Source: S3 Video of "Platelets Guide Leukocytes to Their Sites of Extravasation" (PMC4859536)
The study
The authors use multichannel fluorescence microscopy in the opened cremaster muscle of living, anaesthetised mice to examine how platelets, neutrophils and monocytes interact with each other and with the wall of small venules during acute inflammation.

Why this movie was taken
It belongs to the real-time and time-lapse recordings used to characterise contacts between platelets and leukocytes inside vessels. It shows a postcapillary venule of a CX3CR1-GFP/+ mouse 6 h after stimulation with recombinant murine CCL2, an inflammatory chemokine (injected into the scrotum in this study). Neutrophils are red (PE-labelled anti-Ly6G antibody); platelets are white (DyLight 649-labelled antibody against GPIbβ). In this mouse line GFP (green) marks mainly monocytes, but the caption does not mention green for this movie. The vessel wall is not described as labelled here. Single panel, 24 frames, 148 by 156 pixels; a 20x water-immersion lens was used. Frame interval, scale and blood flow direction are not stated.

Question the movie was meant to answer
How do neutrophils and platelets in the venule move and behave relative to each other over time?

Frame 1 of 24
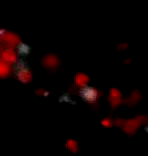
In this postcapillary venule, the vessel type where leukocytes normally leave the blood, neutrophils are accumulating and several have platelets at their surface 6 h after CCL2. CCL2 acts mainly on CCR2-bearing monocytes, so neutrophil recruitment is probably partly indirect, through activated endothelium and other cells. In other inflamed venules, neutrophils roll on selectins, arrest through β2 integrins and crawl before transmigrating. Platelets can bind them through P-selectin–PSGL-1 and GPIb–Mac-1, or adhere to the endothelium themselves.

Ly6G-positive neutrophils lie along a diagonal track that is probably the vessel, crowded into a cluster at one end and more scattered toward the other. GPIbβ-positive platelets form a patch on the cluster's flank and overlap strongly with one neutrophil in mid-track, next to a rounder neutrophil with little platelet signal. Another platelet patch sits apart from any bright neutrophil, perhaps on the unlabelled wall. A faint GFP-like tint near the cluster could be a monocyte, but is too weak to assign.

Overlap in this image does not prove binding, and one frame cannot separate adherent from moving cells. Neutrophils off the track may be extravascular. The coming frames test whether platelets and neutrophils travel together, separate, or stay put.

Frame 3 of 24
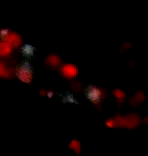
A round, nearly platelet-free neutrophil moves away from its platelet-bearing neighbour, travelling about one cell diameter toward the cluster, further in the first step than the second. So their earlier contact did not hold them together. Its round shape suggests rolling or weak adhesion rather than polarised crawling, but without a frame interval the two cannot be separated by speed.

The platelet-bearing neutrophil only shares the small drift of the whole tissue, so it is probably firmly arrested, in other venules a β2-integrin-dependent state. Its platelets stay with it and now lie mainly on its cluster-facing side, which strengthens the case for attachment over chance overlap. The two platelet patches without bright Ly6G signal also hold position, consistent with adhesion to the wall or to an unlabelled cell.

The cluster itself loosens as neutrophils shift within it, while a neutrophil further along the vessel becomes more compact, perhaps retracting or changing depth.

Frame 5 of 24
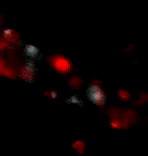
Neutrophils keep moving past platelets that stay anchored, so the two populations behave differently here. Allowing for tissue drift, the round, nearly platelet-free neutrophil advances slightly less than one cell diameter toward the cluster in two unequal steps. It now overlaps a dimmer neutrophil that held its place ahead of it, either touching it or passing at another depth. Uneven progress fits adhesive bonds forming and breaking during slow rolling, but crawling remains possible. A faint neutrophil behind it shifts slightly the same way and brightens.

In the cluster, Ly6G signal drops between the last two frames and a gap opens, as neutrophils move on or leave focus. The platelet patch on its flank and the small platelet spot at its edge only follow the drift, which favours attachment to the wall or an unlabelled cell over carriage by those neutrophils.

The mid-track neutrophil stays put with its platelets, whose signal is now stronger on its cluster-facing side. That lopsidedness could mean redistribution on its surface or a slight turn of the pair.

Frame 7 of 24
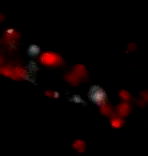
Neutrophils continue to migrate one by one toward the cluster while platelets keep their positions, a sign that these platelet contacts seldom carry them along. The bright neutrophil advances nearly one cell diameter beyond tissue drift, in fairly similar steps, and now abuts the platelet patch at the cluster's edge. It rounds up, then trails a dim tail, which fits intraluminal crawling with a retracting rear better than before, though the dim neutrophil it overlapped may contribute.

A second neutrophil leaves the flank of the platelet-bearing pair and joins the faint cell ahead, without taking visible platelets. So some Ly6G signal I assigned to that pair probably belonged to a passing neighbour. The remaining pair stays put.

Farther back, diffuse signal resolves into separate neutrophils, by separation or refocusing, and one now borders the pair. At the cluster, Ly6G signal disappears from the lower platelet strand, then returns beside it, while the strand persists, again favouring an independent platelet anchor.

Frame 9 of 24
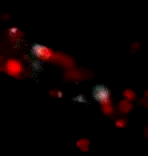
The leading neutrophil makes contact with the anchored platelets at the cluster's edge and slows. Beyond tissue drift, it advances most in the first step and about half as far in the second, while its front comes to overlap the platelets. The platelets are not pushed ahead, so they are probably held by the wall or an unlabelled cell. Slowing could reflect bonds such as PSGL-1–P-selectin or Mac-1–GPIb, but a pause in crawling or overlap at different depths remains possible.

Behind it, dim Ly6G signal draws out into a band, probably a following neutrophil elongating as it advances, perhaps merged with the leader's own tail.

In the cluster, a stretched neutrophil signal becomes compact and bright and parts from the faint platelet strand, which stays.

At the mid-track pair, a neighbouring neutrophil elongates against the platelets and pulls clear of the cells behind. Its signal now runs into the overlap, so my earlier assignment of these platelets to one firmly arrested neutrophil is less secure; successive neutrophils may be touching a fixed platelet group.

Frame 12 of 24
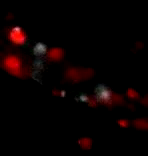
The leading neutrophil probably breaks its contact with the anchored platelets and moves on, so the slowing I noted was a temporary hold. It overlaps them a little more in the first step. By the next, they are a compact patch without Ly6G signal, and a bright neutrophil lies about two cell diameters farther on, beside a small platelet spot. There it does not stop but creeps on by about a fifth of a diameter in the last step. A hop this long between two frames suggests bond rupture under flow. Refocusing of the dim cell already at that spot could mimic its arrival, but not the patch's clearance.

The following neutrophil, now distinct, advances, shortens and rounds up just short of the bare platelets, consistent with rear retraction during crawling.

At mid-track, Ly6G signal spreads under the platelets and reaches the next platelet patch, while a neighbour apparently joins from behind. Both platelet groups stay, so my idea of one arrested neutrophil carrying its own platelets looks wrong. Fixed platelets probably serve as brief contact sites for passing neutrophils.

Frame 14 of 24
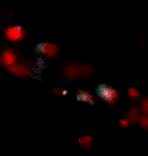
Anchored platelets now engage a second neutrophil, repeating the contact seen with the leader. This follower covers about a third of a cell diameter in the first step and less in the next, when its front overlaps the platelet patch, which only drifts with the tissue. A second slowing at the same site favours real adhesion, perhaps through PSGL-1–P-selectin or Mac-1–GPIb, though overlap in depth remains possible. GPIbβ signal in that patch falls to about a third as the cell arrives, and in the small spot farther on too, but not at mid-track. A tilt in focus at this end is more likely than platelets leaving two sites at once.

At mid-track, the trailing Ly6G band shortens into a compact neutrophil against its platelets, consistent with rear retraction. Just ahead, a neutrophil moves onto the smaller platelet patch until the two signals coincide, and GPIbβ there rises by more than half; a faint platelet spot then appears at its rear, perhaps where platelets are spread or displaced.

Farther on, the two bright neutrophils creep forward. The small platelet spot on one shifts toward its rear as the cell slides past, so that contact is also not carrying platelets along.

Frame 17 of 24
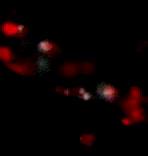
Neutrophils still move from one platelet-marked site to the next, while the platelets mostly hold their places. The follower has almost stopped on its anchored patch: beyond tissue drift it gains only about a quarter of a cell diameter over three steps, with a dim Ly6G tail behind. The patch's GPIbβ signal recovers about threefold, close to its level before contact, so much of the growing overlap comes from platelets reappearing in focus or re-gathering. Slow progress with a tail suggests a polarised cell under adhesive drag. The cell farther ahead advances about half a diameter, and its small platelet spot, which drifts only with the tissue, ends up at its rear. So that spot was probably never riding on the cell.

At the smaller mid-track patch, the change is abrupt: in the last step Ly6G signal stretches forward to the next platelet spot, which dims, and the patch's platelets resolve into two compact foci. The neutrophil has probably elongated off the patch, perhaps rearranging its platelets, although refocusing could contribute.

The larger mid-track contact persists, its signal changes no more than flicker. Behind it, new neutrophils advance and join stationary ones in a touching group, so recruitment into this track continues.

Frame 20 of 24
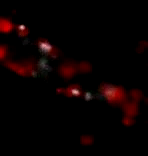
A neutrophil leaves the touching group and engages the larger mid-track platelets just as their signal collapses. It stretches toward them, then shortens into a bright body that overlaps them by the last step, a sequence that suggests protrusion and rear retraction, as in crawling. GPIbβ signal in this patch drops to well under half. Platelets may be detaching, spreading thin or being covered by the arriving cells; stationary neutrophils also dim and blur, so defocus contributes, although the cluster-edge patch does not dim. The neutrophil already there now shows dim Ly6G signal on the far side of the platelets, so it may be spreading or leaving focus.

At the smaller patch, one of the two platelet foci stays anchored while the other moves forward with the contracting neutrophil, slowly at first and more in the last step. The cell probably pulls bound platelets off the patch, so my picture of platelets never being carried needs an exception. The small spot it stretched over is no longer visible.

Farther ahead, the bright neutrophil pulls away from its small platelet spot, which stays with a dim Ly6G body, probably the dim cell that sat there before the bright one came past. The follower remains on its patch, with dim Ly6G signal reaching just beyond it, consistent with a persistent hold.

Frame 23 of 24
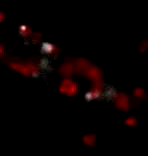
The neutrophil on the larger mid-track platelets lets go and leaves them behind, so this contact too is transient. It first elongates sideways, then stretches toward the dim neutrophils along the vessel as Ly6G signal thins over the patch. By the last step the platelets are nearly bare, and an Ly6G arc runs from those dim cells back to the next anchored platelet spot. That end may be a rear tether of a crawling cell, although merged neighbours could form the same arc. The patch's own GPIbβ signal stays weak although neutrophils resting nearby sharpen again and the neighbouring anchored focus regains its brightness. So some platelets have probably left or spread thin. Behind the patch, the next neutrophil advances and becomes compact.

The neutrophil that pulled platelets forward rounds up. Its GPIbβ focus first brightens, then nearly vanishes within a single step. It probably shed them, or they turned out of focus, so carriage was at most brief.

At the cluster's edge, dim Ly6G signal separates ahead of the platelets while some remains behind, so the hold I called persistent is probably loosening or changing cells. The bright neutrophil farther ahead is leaving the field without its former platelet spot.

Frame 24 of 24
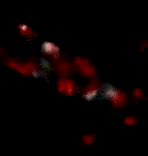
Anchored platelets take on yet another neutrophil as the recording ends. The follower behind the larger mid-track patch advances less than half a cell diameter beyond tissue drift, and its front now overlaps GPIbβ signal that was nearly bare one frame earlier. That GPIbβ signal more than doubles in the same step while the other platelet sites barely change. Platelets may gather or be brought into focus as the cell arrives, but one frame cannot settle it. Serial reuse suggests an adhesive site that outlasts single contacts, perhaps through PSGL-1–P-selectin or Mac-1–GPIb, though depth overlap remains possible.

Ahead of it, the Ly6G arc thins: an elongated body shifts toward the cluster end while dim signal stays at the next platelet spot. This fits a stretched rear tether, or two neutrophils parting. The nearby round neutrophil creeps about a fifth of a diameter the same way.

At the cluster's edge, overlap spreads rearward over the platelets, perhaps as another neutrophil engages. The dim neutrophil beyond apparently closes on the one at the small platelet spot. The bright leader has left the field, and the cluster itself has largely dispersed.

Overall, neutrophils advance intermittently while most platelets stay anchored as transient contact sites; the movie does not show whether platelets direct that movement.

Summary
In a CCL2-inflamed venule, neutrophils migrate intermittently along a shared track while platelets form mostly fixed contact sites. The wall is unlabelled, so these platelets are probably held by endothelium or by an unlabelled cell. The frame interval is not given, so times are frame numbers.

By frame 7, neutrophils approach the anchored platelets at the edge of the cluster. The leader overlaps them and slows around frames 8–9. By frame 11 the patch is bare and a bright neutrophil, probably the leader, lies about two cell diameters on, then keeps creeping out of the field. A follower reaches the same patch by frame 14, nearly stops by frame 17, and overlap is still there at frame 20. Neutrophils also engage the larger mid-track platelets in turn, with release by frame 23 and a new contact at frame 24. The starting cluster largely disperses.

Repeated stretching, dim tails and shortening suggest crawling, although some neutrophils may roll. In other work, adherent activated platelets capture neutrophils through P-selectin–PSGL-1, and Mac-1 binds platelet GPIbα (PMC6255980), but no receptor is tested here. Platelets appear to be carried forward only briefly, around frames 19–21.

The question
The movie answers the question partly. Neutrophils move stepwise toward the cluster end, whereas most platelet sites share one slow displacement in the opposite direction with a neutrophil resting beside the track. This is tissue drift, a little over one cell diameter in the whole movie. Neutrophils reach the patches, overlap them, often slow, and then leave or are replaced (frames 7–12 and 12–20 at the cluster edge; 20–24 mid-track). One platelet focus apparently travels with a contracting neutrophil by less than half a cell diameter (frames 19–21), then its signal is lost by frame 22.

Fixed position does not mean constant signal. GPIbβ at the cluster edge falls to about a third and recovers (frames 12–17). The larger mid-track patch drops to well under half by frame 19, stays low, and partly returns at frame 24. One small spot is gone by frame 18. Focus explains some of this, but platelets may also be lost or regained.

Projected overlap does not prove binding. Fading, refocusing and merging make some cell identities uncertain. The movie gives no absolute speeds, flow direction or view of transmigration, and it has no platelet-depleted comparison, so it cannot show that platelets guide or capture neutrophils.

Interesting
1. Successive neutrophils appear to use the same platelet sites (frames 9–24), so these may be adhesive hotspots that outlast single contacts. I am moderately confident of the reuse, but less sure that platelets cause it, since locally activated endothelium could hold both cell types. Three-dimensional tracking, with platelet depletion or blockade of P-selectin, PSGL-1 or GPIb, would test this.

2. A contracting neutrophil appears to pull one platelet focus off its patch while the other stays (frames 17–21). This could mean that neutrophil traction sometimes exceeds platelet anchorage. My confidence is low to moderate, because the signal soon vanishes. Fast confocal imaging of sparsely labelled platelets, with and without Mac-1 blockade, could distinguish carriage from refocusing.

3. A small Ly6G-positive body stays beside a platelet spot for many frames (1, 7, 12) while neutrophils pass. A neutrophil then stretches over it; the platelets vanish by frame 18 and the body is no longer distinct by frame 23. It could be a membrane remnant shed by a neutrophil and later taken up, or the visible part of an out-of-focus cell. My confidence is low. A nuclear dye, a membrane reporter and deeper z-stacks would tell these apart.

